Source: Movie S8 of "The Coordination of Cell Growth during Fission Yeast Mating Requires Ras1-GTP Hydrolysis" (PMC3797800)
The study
The authors ask how switching off the small GTPase Ras1 matters for signalling and directed cell growth when Schizosaccharomyces pombe responds to mating pheromone. They compare wild type, cells lacking Gap1 (the predicted Ras1 GTPase-activating protein) and cells with Ras1 point mutations.

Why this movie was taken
It belongs to a set of four, one per genotype. These cells carry Ras1 Q66L in place of normal Ras1, equivalent to human Ras Q61L, a change expected to block GTP hydrolysis. They express CRIB-GFP, a marker for active, GTP-bound Cdc42 (bright in this single-channel greyscale view). They also lack cyr1, so respond to pheromone without starvation and divide at a smaller size. Cells are on minimal-medium agarose with 10 µM pheromone. Images were taken every 10 min, keeping the brightest z-slice; 55 frames would be about 9 h. No clock or scale bar is visible.

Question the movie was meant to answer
Where is active Cdc42 in these mutant cells over time in pheromone, and how do cell shape and growth change?

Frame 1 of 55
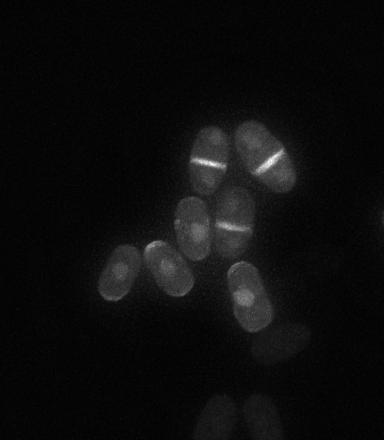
These fission yeast cells are still in their vegetative cycle, placing active Cdc42 where they grow or divide. CRIB-GFP binds Cdc42-GTP, the GTPase that directs actin and secretion to sites of wall growth. From other work, Ras1-GTP feeds two branches: the Byr2 MAPK cascade, which drives the mating response, and Scd1, a GEF that activates Cdc42. Normally Gap1 helps Ras1 hydrolyse its GTP; Ras1 Q66L should stay GTP-bound, so the movie tests whether cells can still confine Cdc42 to one growth site in pheromone.

Three cells carry a CRIB-GFP band right across the middle, with little signal at their tips, as expected when Cdc42 activity moves to the division site during septation. Four undivided cells instead carry faint cortical caps, some at both ends and usually uneven, so Cdc42 is still mostly polar despite the Ras1 mutation. One of these also has a small patch on its side, possibly an old division-site remnant or an early off-axis zone. The round central signal is the nucleus, where this reporter is known to accumulate, so it should not be read as active Cdc42 there. The cells are short, smooth ovals, consistent with cyr1 loss, and none has a mating projection.

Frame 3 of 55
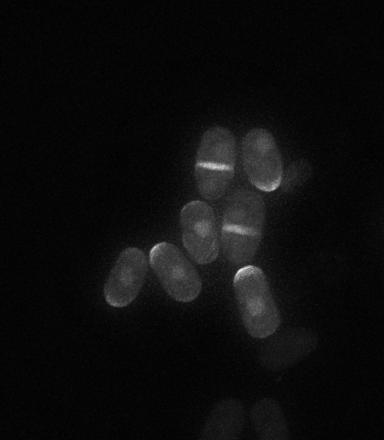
Active Cdc42 is moving from a division site to a growth pole in one cell and keeps shifting between tips in others. The upper-right septated cell has separated. Its sister has faded within 10 min to a dim ghost, so it either tilted out of focus or lysed as the septum was digested. The daughter still in view carries a strong CRIB-GFP cap on what appears to be its new end. Vegetative wild-type daughters usually resume growth at the old end (PMC13741952), so this cap may be leftover septum activity or a newly chosen pole; in the study's matching movie, wild-type daughters in pheromone also came to grow from their new ends. The other two septa persist.

The lowest in-focus cell builds up its cap at one tip while the other stays faint, as expected if poles compete for shared Cdc42 activators. The leftmost cell briefly lights its second tip, then loses it. Such tip-to-tip fluctuation is known from vegetative cells, though 10 min sampling cannot resolve its rhythm. The side patch noted earlier is gone, so it was not a stable off-axis zone. No projection has formed, so Ras1 Q66L has not yet visibly disrupted polarity.

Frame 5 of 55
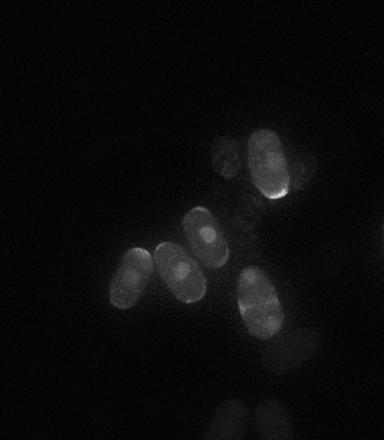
Active Cdc42 has left the growing tip of the lowest in-focus cell for its division site. The cell first lit paired cortical spots at its middle while keeping its tip cap. Ten minutes later it has a faint medial band, no cap and two nuclear signals near opposite ends, so it has completed nuclear division. Cells already committed to the cycle probably finish it before pheromone can arrest them in G1.

The upper-right daughter keeps a strong new-end cap and appears slightly longer, favouring a chosen growth pole over leftover septum activity. The leftmost cell has switched its stronger cap to the opposite tip, and its two neighbours have weak signal at both ends, so unstable tip competition continues.

Both septated cells have abruptly vanished, one at each of the last two time points, and left faint, granular remains where they lay. This probably means that they lysed as their septa were digested, because cells lying below focus elsewhere look smooth and keep their outline; the earlier sister may have lysed in the same way. In other work, misplaced concentrated secretion at the division site can thin the wall and lyse cells after division (PMC9671092).

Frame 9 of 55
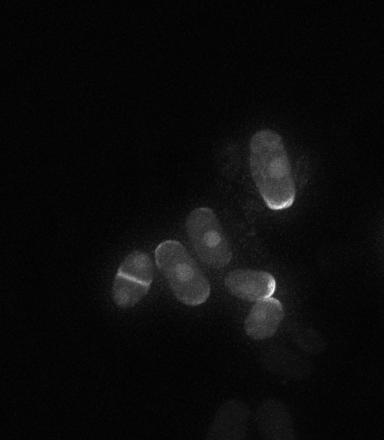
Cells are still finishing divisions, and a daughter again carries its strongest active Cdc42 at the new end. The lowest cell's faint band became a bright, complete septal band within 10 min, persisted about 20 min, then the daughters separated. They have pivoted on a remaining contact, as expected when turgor rounds out the new ends while the septum is digested. One holds a strong CRIB-GFP cap there, its sister a weak one. This could be septum carry-over, but the upper-right daughter has kept its cap and clearly elongated only there, confirming a real growth pole.

The leftmost cell swapped its tip cap for medial cortical spots, then showed two nuclear signals before a septal band, so Cdc42 reached the middle early in division. One middle cell alternates its stronger cap between ends; its neighbour has nearly lost cortical signal. Neither shows a mating projection. Both new daughters remain intact, so separation is not always lethal here.

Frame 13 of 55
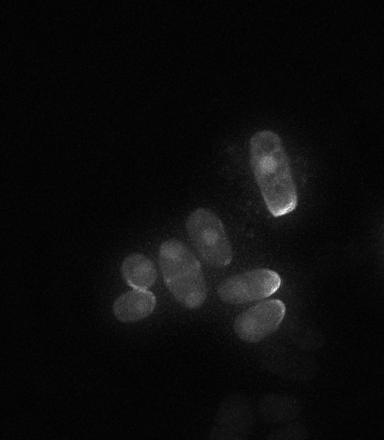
The population is splitting into cells still finishing a division and daughters that grow from one stable pole. In the larger middle cell, active Cdc42 was first at both ends, then favoured the lower tip for about 20 min. Within the next 10 min it lost that cap, showed nuclear signal near both ends and gained a faint medial band, so nuclear division and the switch to septation were quick. It was probably already past the G1 arrest point when pheromone arrived.

The leftmost cell has also separated; its daughters remain in contact and hold CRIB-GFP at their new ends, which may still be septum carry-over. The two earlier daughters have each elongated behind a new-end cap, and the weaker sister has strengthened its own. The upper-right cell keeps its cap, but its tip has become broad and angular.

The smaller middle cell instead shows a small patch at one tip, then at the other 10 min later. This could be pheromone-induced Cdc42 exploration or ordinary tip competition. No clear mating projection has formed.

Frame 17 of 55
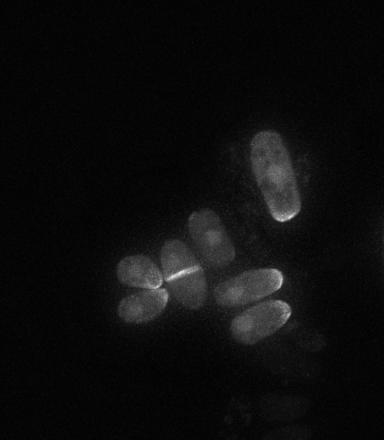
The divided cells have settled into one-ended growth, while the one remaining divider completes its septum and the small middle cell still fails to hold a pole. In the larger middle cell, the faint medial Cdc42 signal became a full band within 10 min, brightened over the next 10 and still persists, with both tips dark and no separation yet.

The leftmost daughters have hinged on their contact until their new ends lie side by side. Both lengthened and kept new-end caps, so these now look like growth poles rather than septum carry-over. The older sister pair also keeps extending behind new-end caps; their nuclei now sit toward the rear. The upper-right cell's angular tip has rounded again as its cap spread across the end, so that shape was temporary.

The smaller middle cell shows only weak patches, alternating between corners of its two ends. Perhaps it cannot recruit enough activator to stabilise one zone, or it is exploring under pheromone. No narrow mating projection is clear.

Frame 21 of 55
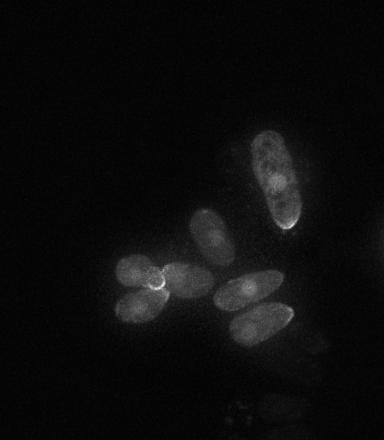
The cells are starting to narrow their growth zones, and one of the leftmost daughters makes the first candidate mating projection. Its new-end Cdc42 cap tightened where three cells meet, and within 10-20 min a rounded bulge, narrower than the body behind it, formed under bright CRIB-GFP. Overlap with its neighbours could exaggerate the neck. The upper-right cell keeps elongating, with a tapering tip and a smaller cap, and the lower of the older sisters has drawn its cap to a pointed corner. Pheromone signalling is probably focusing secretion.

The septating cell separated within 10 min, but only one daughter remains, its new-end cap shrinking toward the leftmost pair. Its sister left a faint haze, favouring lysis at separation over tilting.

The upper older sister abruptly lost its cap and looks slimmer, with a bright central nucleus. This could precede division or reflect lost turgor: its sister looked shrunken and patchy for one time point, then recovered. The small middle cell still has only transient tip patches.

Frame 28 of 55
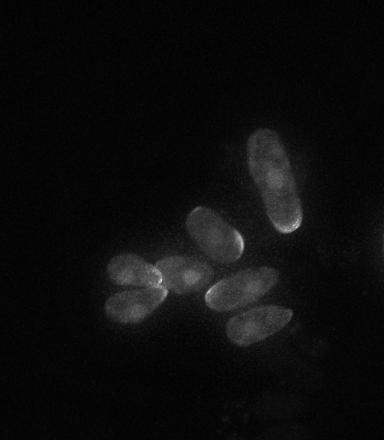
Active Cdc42 is now roaming in the small middle cell, which forms strong zones but cannot hold one. After a weak spell, its CRIB-GFP zone appeared on one flank near the upper end, then at the upper tip, on the opposite flank, at the lower tip and at a lower corner, moving almost every 10 min; a faint second patch now marks the upper end. The cell has widened, as expected if growth is spread over several sites. This weakens the idea of too little activator. Wild-type cells also explore with such zones before mating, but GTP-locked Ras1 Q66L spreads over the whole cortex of vegetative cells (PMC6070293), so perhaps no site is favoured here.

The candidate projection filled with very bright signal for about 20 min where it meets the lone daughter, then returned to a thin cap on a tapered tip without a neck. This may have been intense local activity or membrane packed into a partly collapsed tip; both cells stayed distinct, and the projection now looks doubtful.

The upper older sister did not divide: within 10 min it rebuilt a cap at its opposite end and kept it, so the loss was a pole switch. Its sister held its pointed-tip cap until the last 10 min, then lost it and slimmed, possibly repeating that behaviour or losing turgor. The upper-right cell lost its cap for one time point while its nucleus looked brighter, then regained a broader one and lengthened slightly, so focusing was temporary.

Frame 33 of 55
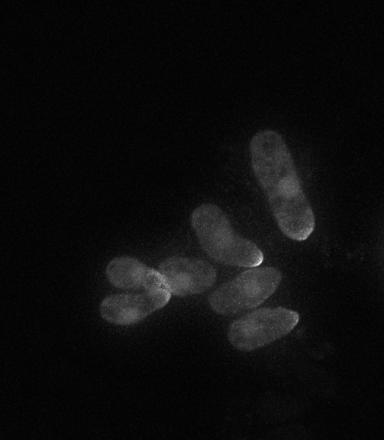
The small middle cell has stopped roaming for now and grows at one site, producing the clearest mating projection so far. The faint patch at its upper end faded within 10-20 min while the flank zone persisted. Over the next 30 min, CRIB-GFP tightened from a broad crescent to a small cap on an outgrowth that bends the cell and is narrower than its body; the zone has stayed on this side for about an hour. Ras1 Q66L therefore does not prevent a zone from winning and lasting this long. Probably a winning zone recruits activators, focusing secretion as rivals collapse, but whether the cell is committed to this site is not yet clear.

Other cells remain less stable. The upper older sister held its cap for about 20 min, lost it within 10, and has not rebuilt it. Its lower sister shrank and brightened, with a spot at its rear, then refilled and regained its pointed-tip cap. This favours temporary turgor loss, perhaps a wall breach that resealed, over simple pole switching. The lone daughter beside the leftmost pair made only a brief cap. That pair now has broader, speckled signal where their tips meet this neighbour; overlap obscures ownership, and no fusion is evident.

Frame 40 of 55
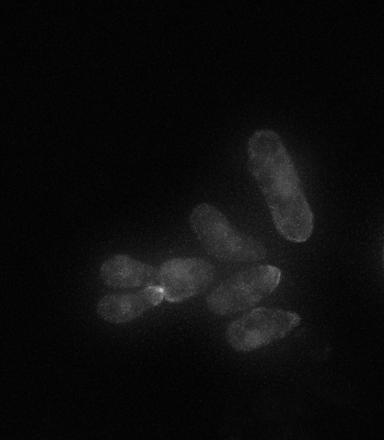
Active Cdc42 has left the small middle cell's projection, and the cell has apparently divided its nucleus without dividing itself. Within 10 min its CRIB-GFP cap faded and a zone lit the opposite end; 10 min later paired foci sat on the two flanks. The next time point showed nuclear signals near opposite ends, in the same order as in the earlier divisions, but no septal band followed. Instead, the two nuclei came back to less than half that separation and lay side by side for at least 20 min before fading. Mitosis despite pheromone, with failed septation, is therefore likely.

The lower leftmost daughter dimmed and shrank, leaving a gap between its body and its bright tip, then refilled over 20-30 min. This supports recurring turgor loss with resealing, perhaps where focused growth weakens the wall. It then shared paired cortical foci with its right-hand neighbour, now a bright spot at their contact; no fusion is evident. Its sister's tip, behind a neck, repeatedly held a round, CRIB-rimmed body, perhaps a vacuole or partly retracted cytoplasm.

The upper older sister rebuilt its outer-end cap and held it for at least 30 min, while the lower sister has again shrunk behind its narrow tip. The upper-right cell's cap has spread and weakened.

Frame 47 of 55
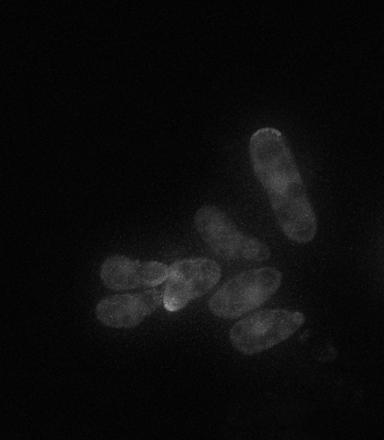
Active Cdc42 keeps relocating in cells that had seemed settled, while the lone daughter now gives a better candidate projection. The bright contact with the lower leftmost daughter did not lead to visible fusion. Instead, the daughter's own CRIB-GFP crescent spread over the adjacent corner, dimmed, then brightened again on an outgrowth narrower than its body. The cap stayed on that side for about an hour, so secretion probably remained focused there. The lower leftmost daughter lost its cap and its tip is now faint and granular, perhaps another turgor loss. Its sister held a cap for at least 40 min before it faded, leaving a bulbous tip behind a neck.

The upper older sister lost its cap within about 20 min. The lower sister refilled, briefly regained its tip cap, then lost it again. The upper-right cell's old zone faded, and a strong cap appeared at its opposite end within 10 min, a pole switch after long one-ended growth. The small middle cell has no clear cortical zone; a round body now lies in its tapered end, perhaps a nucleus or vacuole.

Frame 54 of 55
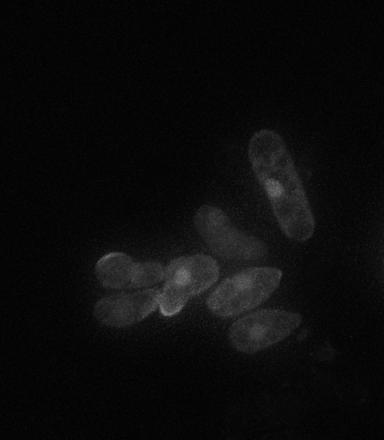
Active Cdc42 is still turning over between sites, but the lone daughter now sustains growth at one place. Its CRIB-GFP cap stayed on the side outgrowth for the whole 70 min, and the outgrowth lengthened slightly, strengthening the case for a mating projection.

The upper leftmost daughter switched poles: a crescent formed at its rounded end, opposite the necked tip, and has lasted at least 30 min. The lower leftmost daughter refilled its granular tip, again favouring recoverable turgor loss; bright signal where it touches the projection cannot be assigned to either cell, and no fusion is evident.

The upper-right cell's new cap faded within 20 min, so that switch did not hold. Its nucleus then appeared at different positions every 10 min, once elongated, perhaps the microtubule-driven nuclear movement known from pheromone-treated cells. The upper older sister regained a small outer-end cap only in the last 10 min, while its lower sister and the dim small middle cell have no clear zone. Ras1 Q66L cells can thus focus Cdc42, but rarely keep it there.

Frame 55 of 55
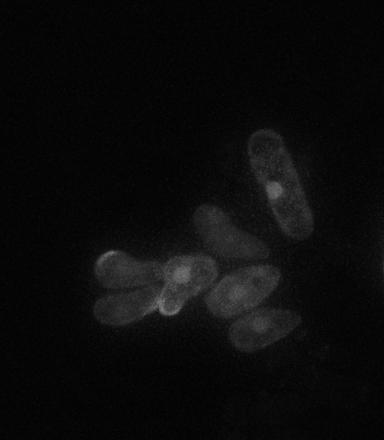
Active Cdc42 holds its place in two cells and slips away in another over these last 10 min. The lone daughter keeps its CRIB-GFP cap around the end of its side outgrowth, so secretion is probably still directed there, although the cap now wraps further along the flank facing the lower leftmost daughter. Signal still meets at their contact, but both cell outlines remain and no fusion is evident.

The upper leftmost daughter retains the crescent at its rounded end. Its neck has largely smoothed out, so that constriction may have reflected temporary turgor loss or tilt rather than a fixed projection shape. The upper older sister has already lost the small outer-end cap it had just regained, another short-lived zone.

The upper-right cell's nucleus stayed put this time, and its cortex has no strong zone. The movie thus ends with polarity still possible under Ras1 Q66L but often unstable; comparison with wild type is needed to attribute that to the mutation.

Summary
In fission yeast, GTP-bound Cdc42 directs secretion, and so wall growth, to one part of the cortex. From other work, Ras1-GTP promotes this through Scd1 and drives the pheromone MAPK cascade through Byr2 (PMC13108886). At 0 min, these Ras1 Q66L cells were vegetative ovals with CRIB-GFP at septa or in uneven tip caps. Until about 3 h, several finished divisions, with Cdc42 leaving tips for the middle and then marking new ends, while others vanished around separation, probably by lysis. Surviving daughters elongated behind new-end caps, mostly at one end, and the upper-right cell lengthened markedly.

From about 3 h 20 min, some zones narrowed, but most later faded or moved. The small middle cell roamed between sites around 4-4.5 h, grew a bent outgrowth by 5 h 20 min, lost its cap there 10 min later, and then apparently divided its nucleus without a septum. The lone daughter sustained a side outgrowth from about 7 h 40 min to 9 h. Several cells shrank and refilled, and no fusion was evident. Probably, zones can assemble without normal Ras1 hydrolysis but are hard to maintain.

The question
The movie largely shows where active Cdc42 is, but not why it is unstable. It first occupies septa and tips (frame 1), then new-end growth caps (frame 9), and later a few narrower zones (frames 21 and 33). Caps often fade, reappear or switch ends, and frame 34 shows the small middle cell's bent outgrowth just after its cap was lost. Shape changes from short ovals to elongated, tapered or bent cells. The best candidate mating projection is the lone daughter's side outgrowth, with CRIB-GFP around its end in frame 55. In the study's matching wild-type movie, two daughters instead each kept one tip cap for most of the movie and extended long, straight projections. Mutant cells can therefore focus Cdc42 and growth, but few hold a site. With about seven cells, 10 min sampling, fading fluorescence and drift in focus, the contrast fits an effect of blocked GTP hydrolysis but does not prove it; counts across many cells of each genotype are needed.

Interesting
1. Cells lyse, or lose volume and recover. Cells that vanished around separation left granular remains, and the brightfield movie of the same mutant shows a daughter collapsing at separation. Others shrank, especially behind narrow tips, then refilled. Misplaced or overly focused secretion may outpace wall repair, as when concentrated secretion thins walls and lyses cells in other work (PMC9671092). Shrinkage with recovery is fairly certain, but one wild-type cell also did this once, so it is not unique to the mutant. Brightfield z-stacks with propidium iodide, Rgf1 or other wall-integrity reporters, and sorbitol support would test the cause.

2. Daughters start growing at the new end. Most traceable daughters kept caps there and elongated, whereas vegetative wild type usually resumes at the old end (PMC13741952). The wild-type daughters in the matching pheromone movie also came to grow from new ends, so the Ras1 mutation is not needed; pheromone or cyr1 loss is the likelier cause. The sample is small. Lectin-marked old walls, compared with and without pheromone and with and without cyr1, would separate these.

3. A nucleus probably divides late in pheromone without cell division. In the small middle cell, flank foci (frame 35) were followed by nuclear signals near opposite ends (frame 36), which then came back together with no septal band (frames 37-39). The order matches the earlier divisions, so I am moderately confident. Perhaps pheromone arrest leaks while septation fails. Histone, tubulin and contractile-ring markers at 1 min intervals would test this. The upper-right cell's shifting nucleus near the end is a separate matter, since wild-type nuclei also shift in pheromone.

